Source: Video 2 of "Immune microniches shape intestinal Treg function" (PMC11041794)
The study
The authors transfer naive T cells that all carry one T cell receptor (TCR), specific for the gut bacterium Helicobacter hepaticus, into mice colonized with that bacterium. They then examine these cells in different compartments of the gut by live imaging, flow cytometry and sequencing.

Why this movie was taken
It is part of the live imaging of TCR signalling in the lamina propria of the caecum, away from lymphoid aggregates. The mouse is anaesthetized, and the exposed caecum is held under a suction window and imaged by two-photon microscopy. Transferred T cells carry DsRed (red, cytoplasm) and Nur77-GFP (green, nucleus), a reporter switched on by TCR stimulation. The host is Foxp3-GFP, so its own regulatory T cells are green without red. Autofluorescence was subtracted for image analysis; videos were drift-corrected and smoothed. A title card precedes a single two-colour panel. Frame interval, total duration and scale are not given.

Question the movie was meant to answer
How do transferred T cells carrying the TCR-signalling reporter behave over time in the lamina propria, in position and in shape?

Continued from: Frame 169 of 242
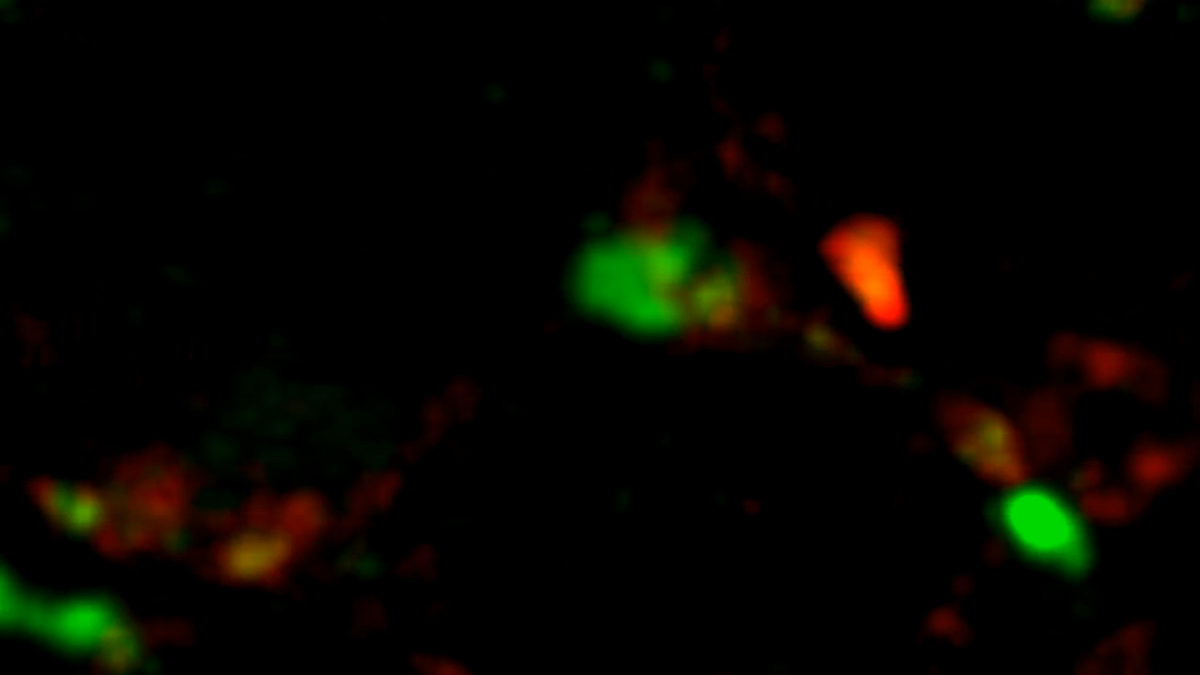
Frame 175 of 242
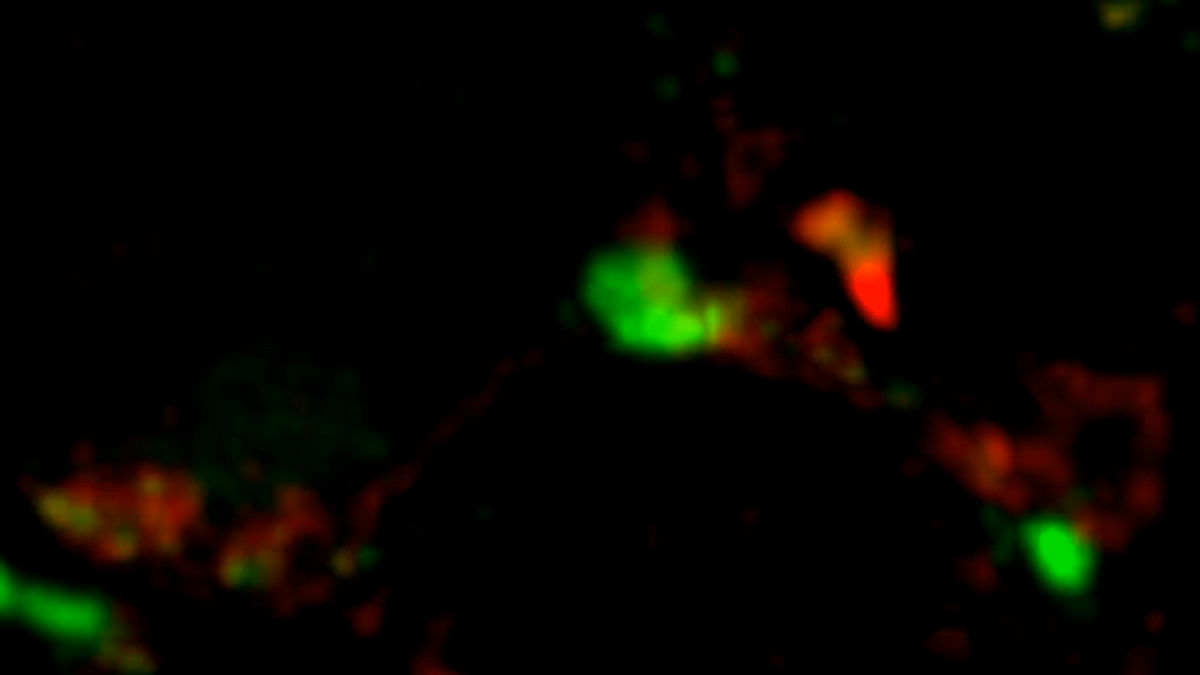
The transferred T cell now turns its front and stretches while its rear stays nearly anchored, so this is reorientation more than travel. A small DsRed-rich bulge first appears on the side of the broad front facing the larger, lobed probable Treg. The bulge then becomes an obliquely angled lobe, bending the wedge and lengthening it by roughly a quarter. Local actin-driven protrusion probably starts the turn, as when a T cell explores a new path; confinement by tissue could also impose the bend.

Nur77-GFP overlap shifts out of the tapered end into the bend and front lobe, leaving the rear richer in DsRed. The nucleus has therefore probably moved forward, making the earlier overlap easier to interpret. Crawling T cells commonly carry the nucleus ahead of a cytoplasm-rich uropod, and this rear fits that arrangement, though tilt in depth could contribute. The redistribution is not evidence of new TCR signalling.

The probable Tregs change outline but stay nearby, and the new lobe does not visibly reach either.

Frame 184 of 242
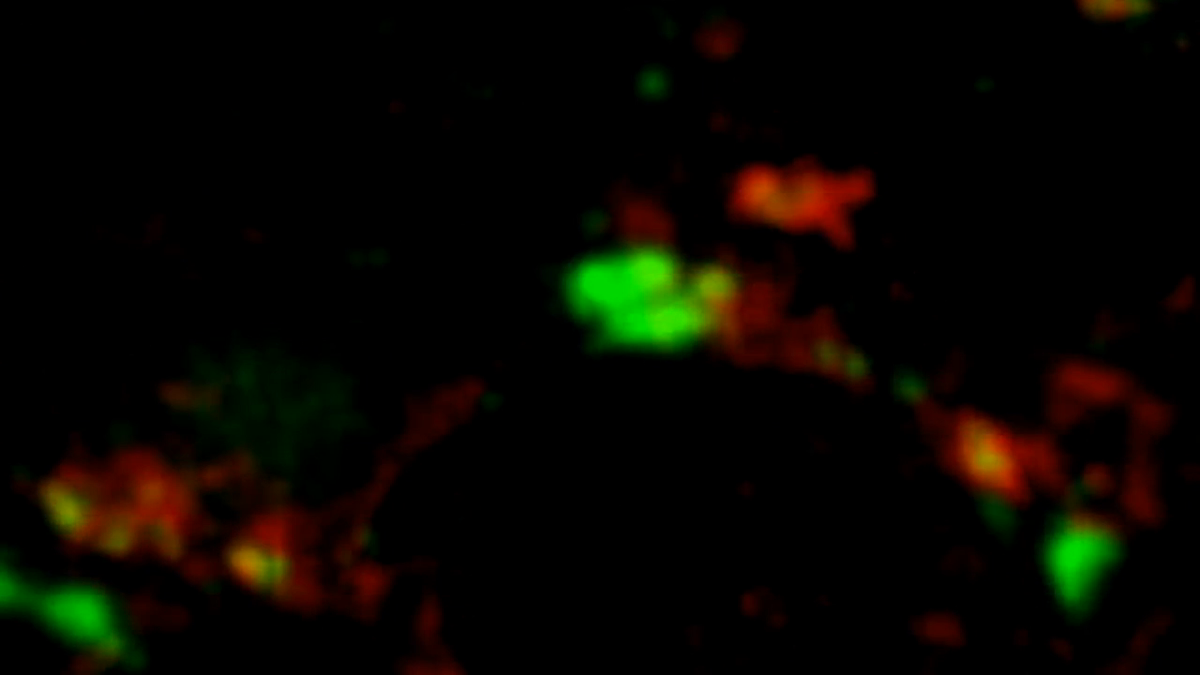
The transferred T cell completes its turn by pulling its rear into the new front, so the reorientation becomes another step. The DsRed-rich tail shortens first as the front lobe broadens, and is reduced to a small spike by mid-interval. A rounded DsRed-rich knob then appears beside it, and the cell finally stretches along an axis turned by roughly 55 degrees from its old one, with a forked trailing end. Actomyosin contraction would explain the retraction; the knob could be a bleb or an exploratory protrusion, and the remaining prongs could be adhesions or tissue holding the rear. Net movement is about two-thirds of the larger Treg's width, faster than in the preceding turn.

Nur77-GFP gathers in the front lobe early, supporting a nucleus carried ahead of the tail. Later it spreads and fades along with DsRed, so shape or depth is a likelier cause than reduced signalling.

The larger Treg becomes more lobed and the smaller one tapers, both nearly in place. A dark gap still separates the T cell from both.

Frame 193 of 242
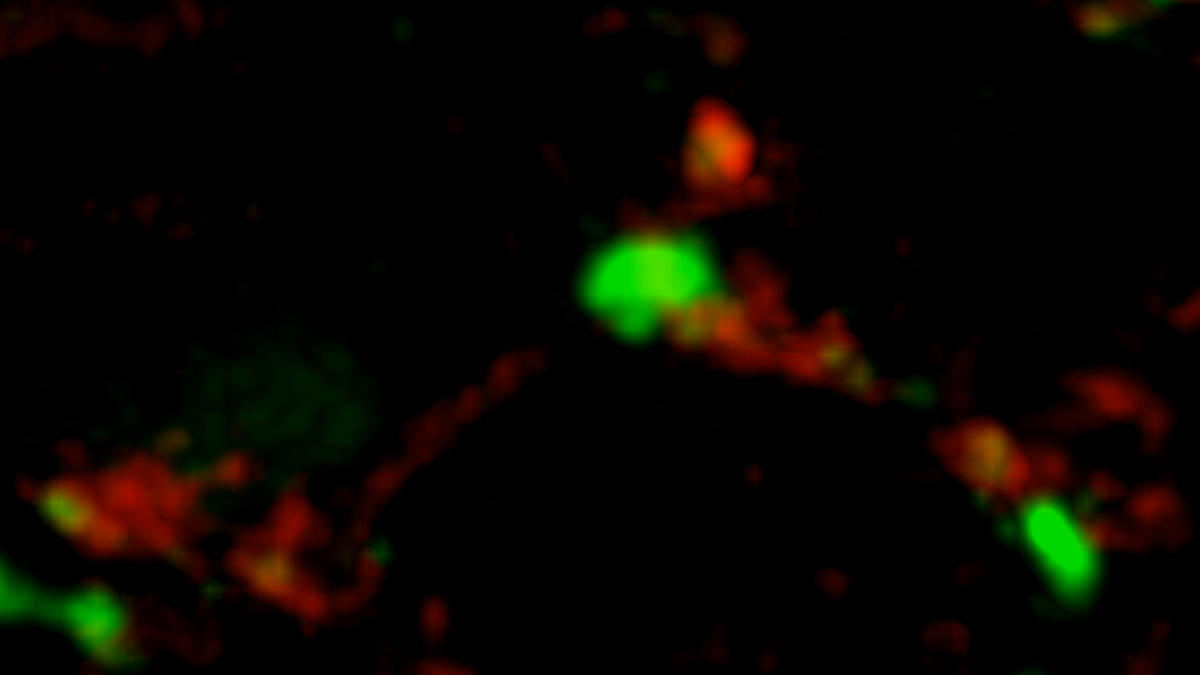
The transferred T cell finishes its step by pulling in its forked rear, then probes in several directions before compacting. The prongs withdraw first as the body contracts into a DsRed-rich wedge, supporting the view that they formed a retracting rear. The cell next opens briefly into a thin, dim crescent with projections at several points, then gathers into a short oval turned by roughly 65 degrees from its earlier axis. It moves about three-quarters of the larger Treg's width, mostly before it compacts. Actomyosin contraction and competing actin-driven protrusions could explain this; compaction alone does not show stable antigen contact.

Nur77-GFP lies first on the advancing side, then within a rim of DsRed, as expected if cytoplasm fills protrusions around the nucleus. DsRed and GFP both drop sharply in the crescent and return when the cell compacts, so the dimming was geometric; the crescent may be a partial slice of a cell that briefly moved in depth.

Faint DsRed now spans much of the gap to the larger Treg, perhaps as a trailing process, but autofluorescence could mimic it. That Treg loses its deep lobes and the smaller becomes rod-shaped, both nearly in place.

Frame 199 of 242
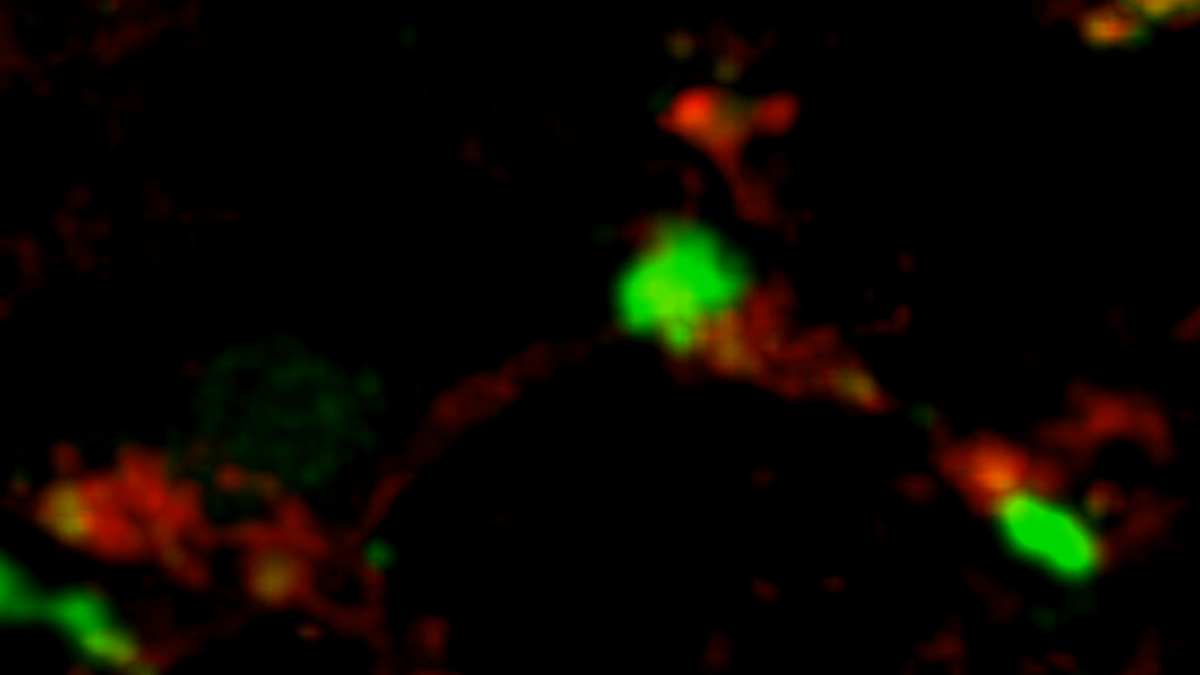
The transferred T cell loses its rounded form almost at once and polarizes again, so the rounding was a brief pause rather than stable arrest. It first lengthens, with a narrow tail on the side toward the larger Treg. Its advancing end then splits into two DsRed-rich lobes, leaving a Y with a thin, dim trailing stalk. Relative to that Treg the body moves only about a third of the Treg's width farther away. Competing actin-driven fronts, with a rear not yet contracted, would explain this; an obstacle in the tissue could also split the front.

Nur77-GFP fades to a weak signal at the fork, so the nucleus probably sits there while cytoplasm fills the lobes. Thinning or depth could account for the fading.

The faint DsRed that seemed to bridge to the larger Treg partly stays beside that Treg as the T cell separates, so it was probably at least partly autofluorescence rather than a trailing process. The larger Treg becomes more compact and the smaller one pivots, both nearly in place.

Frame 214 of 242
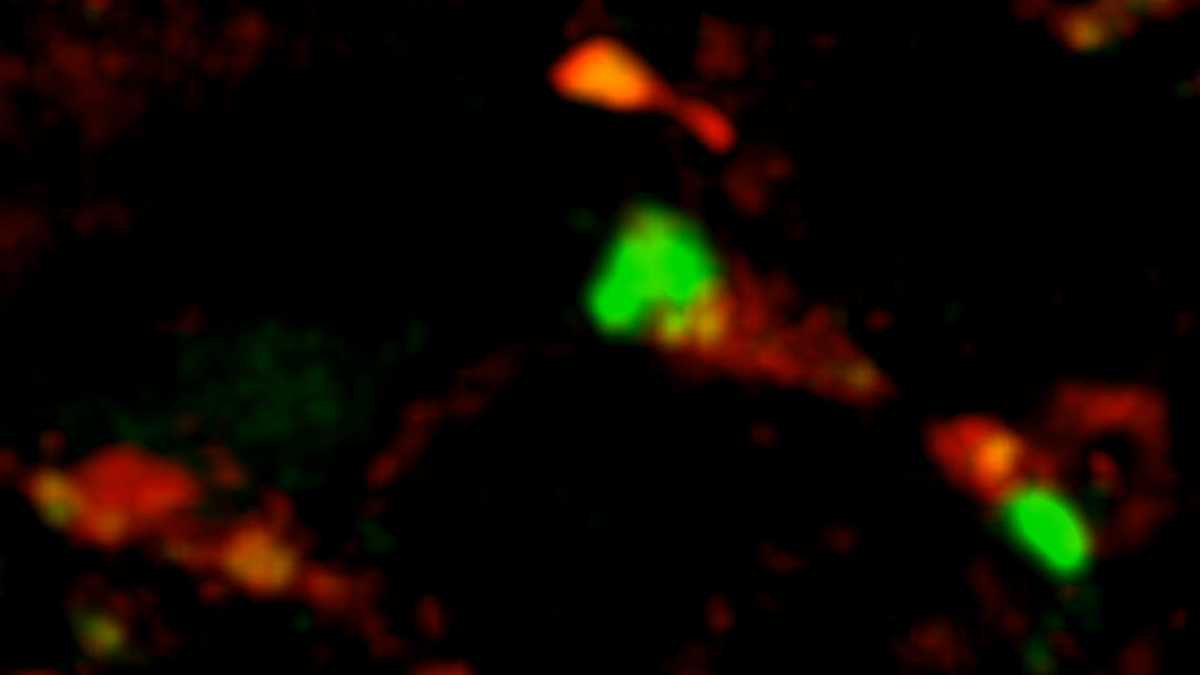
The transferred T cell settles the competition between its two lobes: one becomes the front, the other the tail. The lobes first move apart until only a thin bridge joins them. The lobe farther from the smaller probable Treg then enlarges while the other narrows and is drawn along behind. One actin-driven front winning while actomyosin pulls in the loser would explain this, perhaps around an obstacle. The loser was therefore at most a temporary front. The old stalk fades, leaving faint DsRed behind that is probably autofluorescence.

Weak Nur77-GFP lies in the bridge, then reappears brightly in the winning lobe as that lobe fills. The nucleus has probably squeezed through, and its earlier dimming was largely thinning or depth; renewed TCR signalling is not needed. The main body advances roughly three-quarters of the larger Treg's width.

Both Tregs reshape nearly in place, but the GFP-bright host cell at the edge leaves the field, so the tissue still permits host-cell movement.

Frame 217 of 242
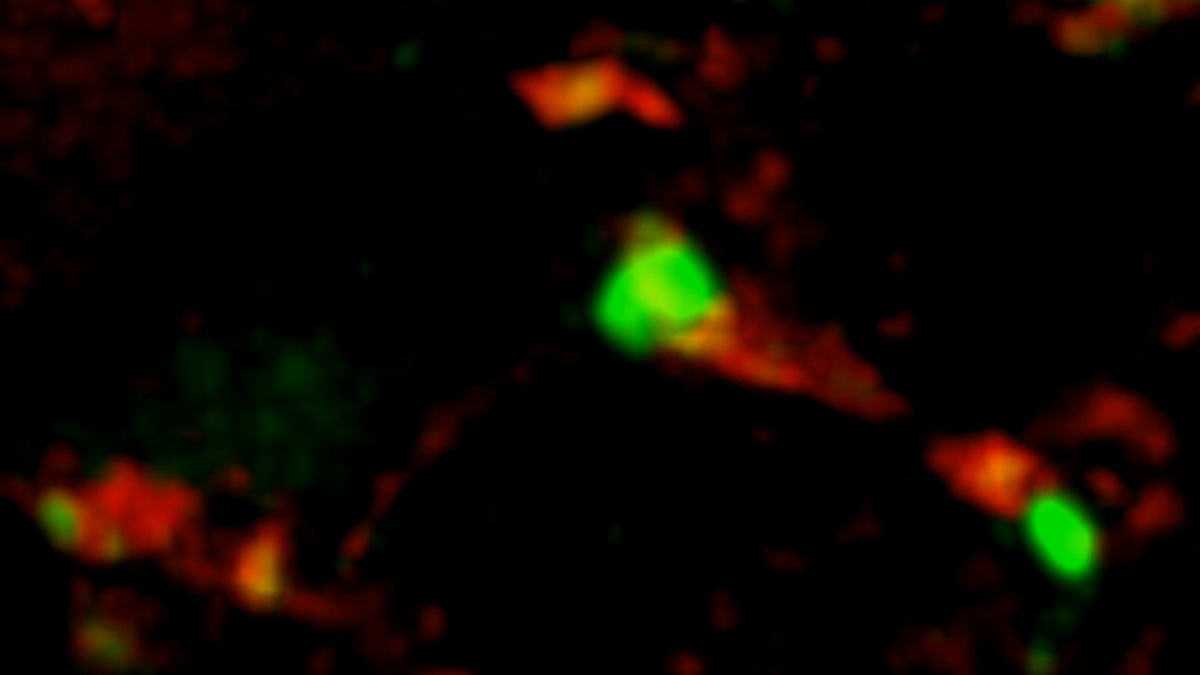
The transferred T cell now brings its tail up behind the front it has chosen, taking another short step away from the smaller probable Treg. The narrow bridge thickens as the losing lobe is drawn in, so the dumbbell becomes a shorter, bent body with an angular leading end. Relative to the two Tregs, the tail tip advances about half the larger Treg's width and the front somewhat less. Actomyosin contraction returning cytoplasm through the neck, while actin spreads the front, would explain this and supports the lost lobe now serving as a uropod.

Nur77-GFP overlap shrinks to a dimmer patch at mid-body, leaving both ends richer in DsRed. The nucleus probably sits behind the newly spread front; the dimming is too quick for reporter loss and more likely reflects depth or shape.

The larger Treg's notch fills in and it becomes more compact, while the smaller stays oval, both essentially in place.

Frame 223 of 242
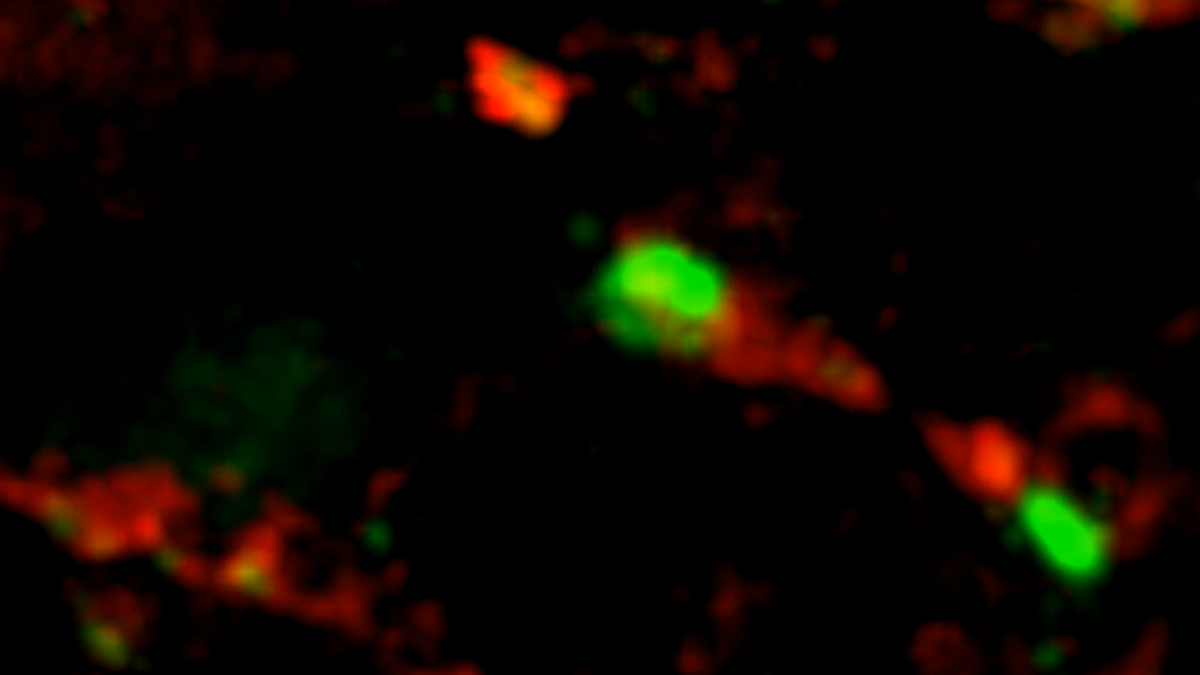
The transferred T cell completes its step by drawing in the tail, and its body becomes a compact block, shortened by just over a quarter. The tail first thins to a narrow process while a lobe bulges from mid-body on the side toward the larger probable Treg; then the process shrinks to a faint spike and the lobe is absorbed. The body moves about two-thirds of the larger Treg's width, farther from both Tregs. Actomyosin contraction at the rear would explain this and supports the tail acting as a uropod; the lobe may be a brief side protrusion or cytoplasm and nucleus bulging under pressure.

Nur77-GFP overlap passes through the bulging lobe and ends toward the rear, behind a DsRed-rich leading side. Its renewed strength supports the earlier dimming being geometric.

The larger Treg becomes bean-shaped as one side dims, perhaps leaving focus, while the smaller elongates slightly; both stay in place.

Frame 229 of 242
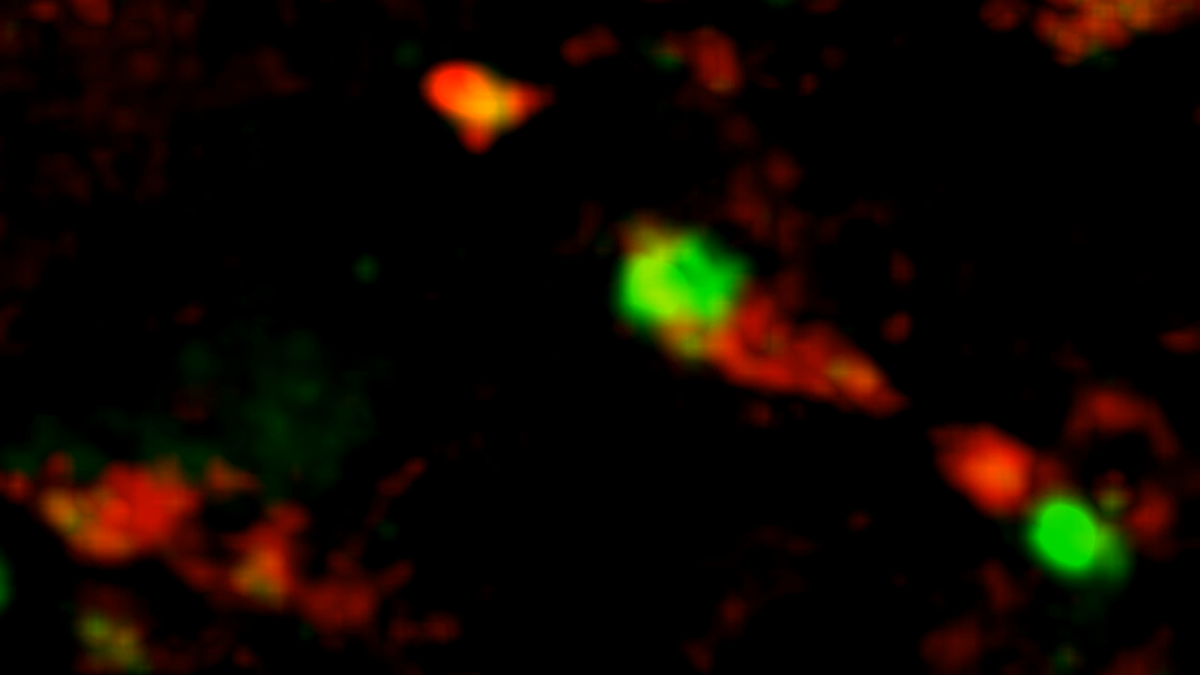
The transferred T cell turns its compact block into a polarized body and takes another short step, continuing away from both probable Tregs. The DsRed-rich leading side rounds into a blunt front, while the opposite end tapers to a point. A second small spike forms on the flank toward the larger Treg late in the interval. The step is fairly even, about half the larger Treg's width relative to that cell and slightly less relative to the smaller. Actin pushing the front while the rear is squeezed in would explain this; the spike could be a trailing adhesion or a new side protrusion.

Nur77-GFP overlap, earlier toward the rear, now lies mid-body just behind the front, so the nucleus has probably moved up. Retained reporter again accompanies steady, directed movement, without showing current signalling.

The larger Treg's dim side brightens again, then its outline becomes blockier, so that dimming was probably focal. The smaller one rounds up. Both stay nearly in place.

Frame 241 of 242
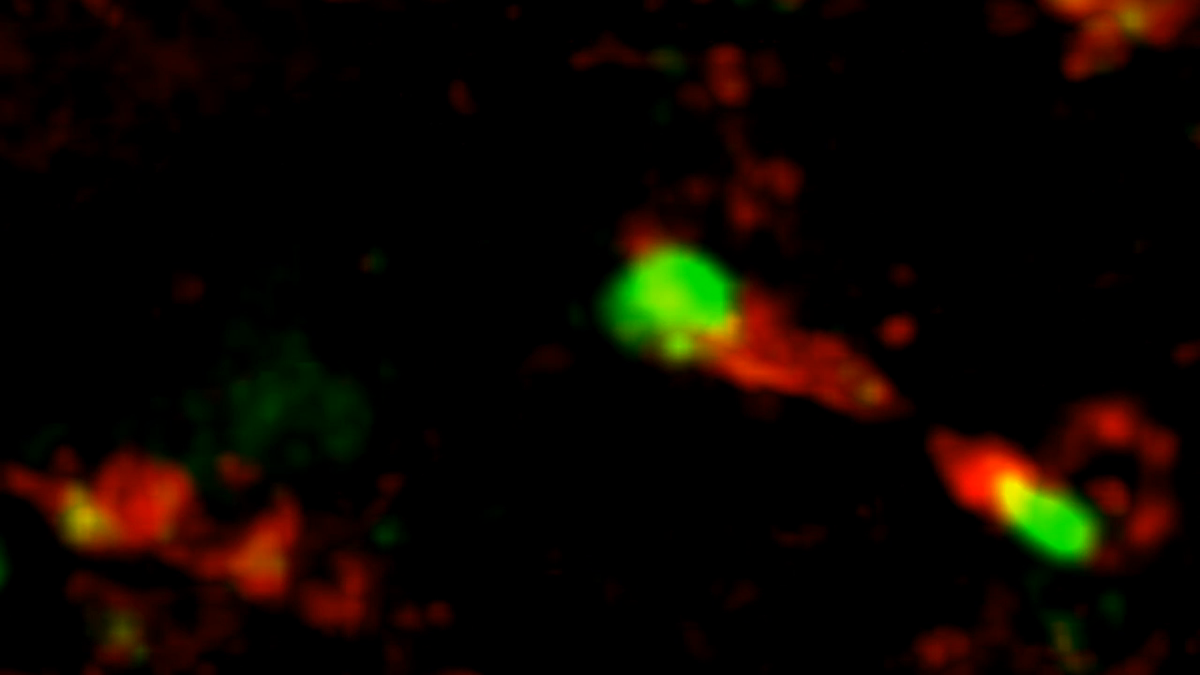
The transferred T cell probably leaves the imaged depth, so its in-plane steps may underestimate its total movement. It first contracts into a compact body with a short tail on the side toward the larger probable Treg. Nur77-GFP overlap then disappears quickly, leaving a small DsRed remnant on that rear side, which shrinks and vanishes almost without shifting. If the nucleus leads a cytoplasm-rich uropod, crawling in depth would produce this order; a sharp edge in the remnant warns that signal subtraction may contribute. Death or fragmentation is not excluded, but bright neighbours argue against general bleaching.

The larger Treg withdraws a small side projection and rounds into an oval. The smaller elongates against DsRed-channel material, where the signals overlap; contact or overlap in depth could explain this, so it is not evidence of Nur77 induction.

Before disappearing, this one cell combined retained reporter with repeated reshaping and stop-and-go displacement, rather than stable rounded arrest.

